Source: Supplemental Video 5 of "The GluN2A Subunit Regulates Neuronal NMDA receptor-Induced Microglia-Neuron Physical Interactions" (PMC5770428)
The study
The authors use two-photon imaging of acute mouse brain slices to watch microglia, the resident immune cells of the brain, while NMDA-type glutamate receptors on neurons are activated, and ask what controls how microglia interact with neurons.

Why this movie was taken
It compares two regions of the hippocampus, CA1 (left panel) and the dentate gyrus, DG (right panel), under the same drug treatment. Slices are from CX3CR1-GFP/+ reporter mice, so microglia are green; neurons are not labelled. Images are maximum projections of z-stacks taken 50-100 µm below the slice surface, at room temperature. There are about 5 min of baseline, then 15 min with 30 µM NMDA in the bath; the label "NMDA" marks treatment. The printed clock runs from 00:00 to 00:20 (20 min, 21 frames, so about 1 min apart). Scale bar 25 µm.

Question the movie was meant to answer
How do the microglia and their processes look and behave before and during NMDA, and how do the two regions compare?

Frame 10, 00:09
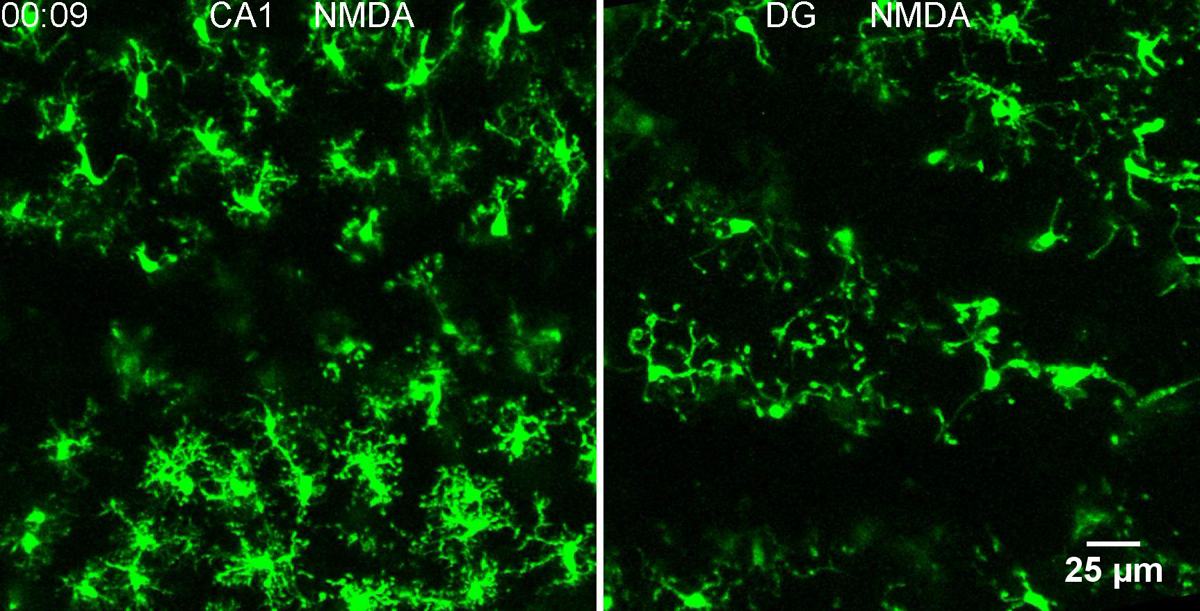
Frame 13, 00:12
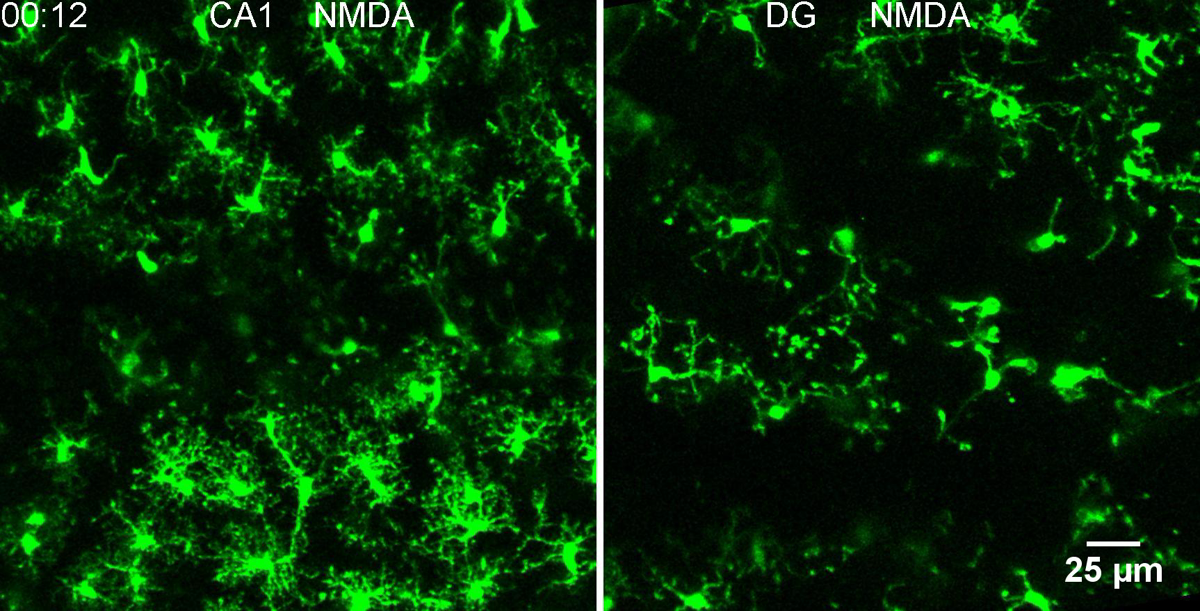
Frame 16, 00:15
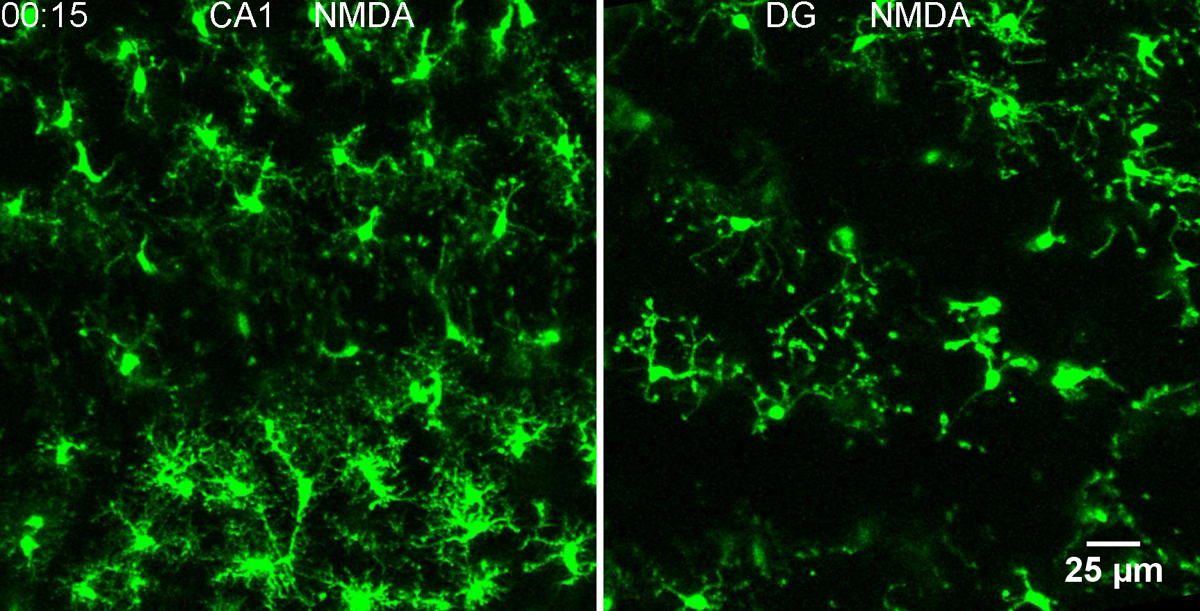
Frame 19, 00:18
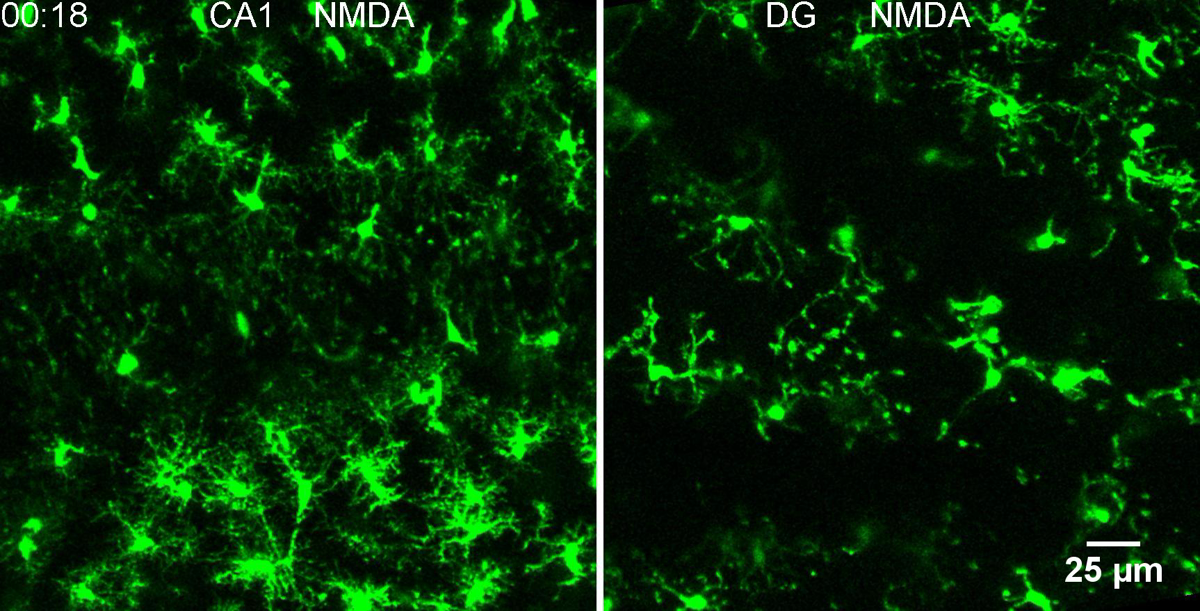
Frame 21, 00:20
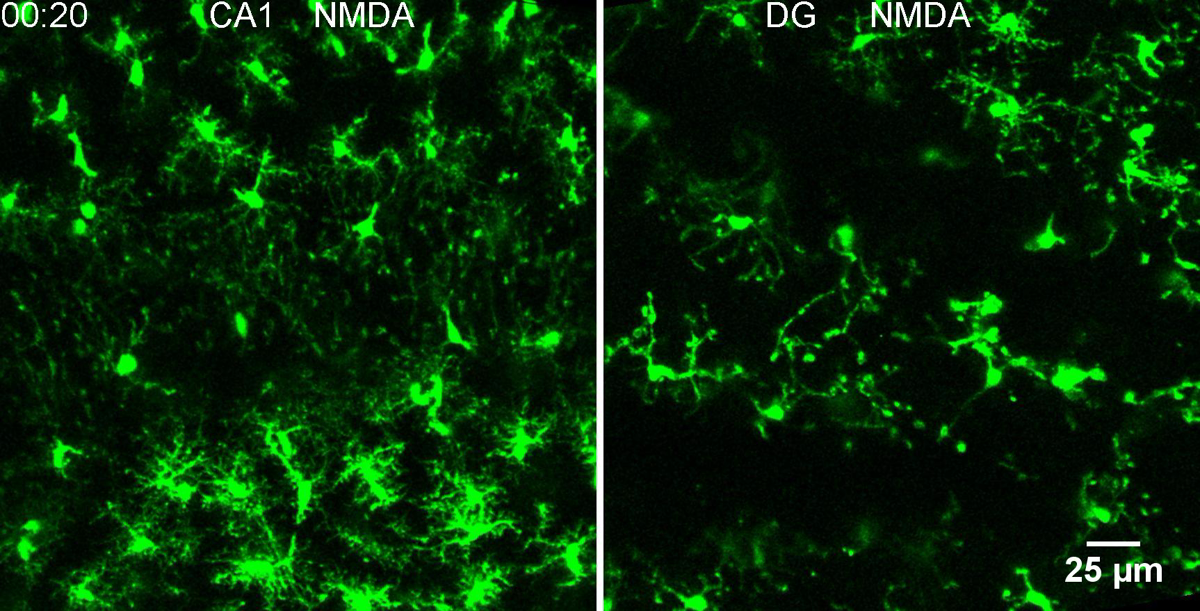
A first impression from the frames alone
Edge microglia send fans of thin, near-parallel processes into the probable pyramidal layer. Seen: from about frames 15-17 the large cell and the star-shaped cell above the band grow fine threads mostly from the sides facing the band, and by frames 20-21 many threads run across the band in a shared direction. This adds a directional bias to the otherwise widespread outgrowth. Inference: the pyramidal somata or proximal dendrites may be a strong source of attractant, or cell packing may channel the processes into parallel gaps. Depth drift could exaggerate thread density, but does not easily explain band-facing fans on cells whose somata stay sharp.

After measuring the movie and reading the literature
Microglial threads fill neuron layer crosswise
When neurons in a mouse hippocampus slice are overstimulated, fine microglial threads fill the packed neuron cell-body layer and tend to run across it in one shared direction, but why they line up, and whether the drug changes the angle, is untested.

The decisive tests cannot be run: the movie is a projection, neurons are unlabelled, and there is no P2Y12 block or receptor deletion. So the cause of the pattern, attraction or channelling, is untested. I also could not show that NMDA changes the angle: none of three other slices tested had a clear rise in lean.

What is seen is narrower. In this CA1 slice thread coverage of the cell-body band rose from 0.05 to 0.17, with a final axis of 79 degrees and bias 0.44 (CI 0.34 to 0.54). New threads alone gave 0.41 in the band, 0.02 at its upper edge, -0.05 in oriens and -0.21 in radiatum. The bias dipped at frame 18, and the window just below the band also leaned. Three of four edge cells gained more thread on the band side; the fourth was even and grew most sideways. Cells were chosen by eye and neighbours may contribute.

Four of five other movies have a cell-layer window with a significant lean in a responding panel; ifenprodil does not reach significance. NVP (0 of 8 windows) and DG (0 of 16) show none, but isolated windows lean in the poorly responding 4-min and P7 panels, and one deeper P30 window leans too. The lean is therefore common in the layer but not exclusive to it or to the drug response.

Depth change is a partial explanation. The band widened by about 5 µm; some bodies sharpened and one edge cell blurred away. Against it as the whole cause, both flanks filled before the middle, and late threads had no baseline trace. The paper's figures show no filling with NVP or at P7.

I favour known process extension entering from the flanks and taking the layer's geometry. Simple filling of an empty strip fits as well as guidance or a gradient from pyramidal cells.

The source paper already measures the filling by area, including its delay and absence in oriens. In the text, supplement and Figures 2 to 5, I found no angle, sidedness or widening. The nearest opened relative for direction is rod microglia perpendicular to this layer 24 h after oxygen-glucose deprivation. The two 2014 founding papers could not be opened. What remains new is modest: an angle, and three of four cells biased toward the band.

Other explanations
(1) Geometric filling with no guidance or special attractant: cells beside an empty strip can fill it only by crossing it. Fits all data, not excluded; the simplest version of the best explanation (about 40% as sufficient cause of the angle). (2) Attractant gradient from the layer: fits 3 of 4 fans, against it 1 of 4; about 25% as chief cause. (3) Depth shift or swelling: real part. Tissue above moved up about 8 px and below down about 3 px, about 5 µm in all; blurred bodies sharpened, edge cells changed apparent shape, and one right-hand edge cell blurred out, so the reader's point that somata stay sharp is not safe. Against it as whole cause: edge-to-middle order, and absence of the response with NVP and at P7 in the paper's figures. About 20% as main cause of new threads; likely inflates density. The roughly 6% stretch seems too small for the angle (estimate, not simulated). (4) Threshold or scan artefact: disfavoured by threshold sweep and rotation; under 3%. Percentages for (1) and (2) concern the angle, (3) the appearance of threads; they need not sum to 100.

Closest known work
Nearest opened: PMC5770428 (source): same filling of the same layer, by area. Left as new: a cross-layer angle, and 3 of 4 cells biased to the band. PMC5237828 (opened, passages): calls NMDA/glutamate process extension global and P2Y12 dependent; no angle in the passages returned. PMC8836225 (opened, passages): rod microglia perpendicular to the CA1 cell layer along apical dendrites 24 h after oxygen-glucose deprivation; same axis, but whole cells, hours and mainly SR. PMC6802598 (Dissing-Olesen 2014) and PMC4200107 (Eyo 2014): tried, not available; either may already describe direction. PMC3398896: search abstract only, migration of cell bodies to the layer over days.

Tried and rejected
Whole-frame drift: at most 2.6 px; the halves move oppositely, so it is widening. Same threads at baseline: not found in the stack; deeper planes cannot be checked. Fan on every edge cell: rejected, 3 of 4. Alignment of fans themselves: not supported, upper-edge new threads V 0.02. NMDA-evoked change of angle: not established, 0 of 3 other slices. Needed but not possible here: 3D angles, labelled neurons, P2Y12 block, NMDA receptor deletion. Not run for lack of calls: per-cell sectors in other movies, neighbour exclusion, simulated stretch.

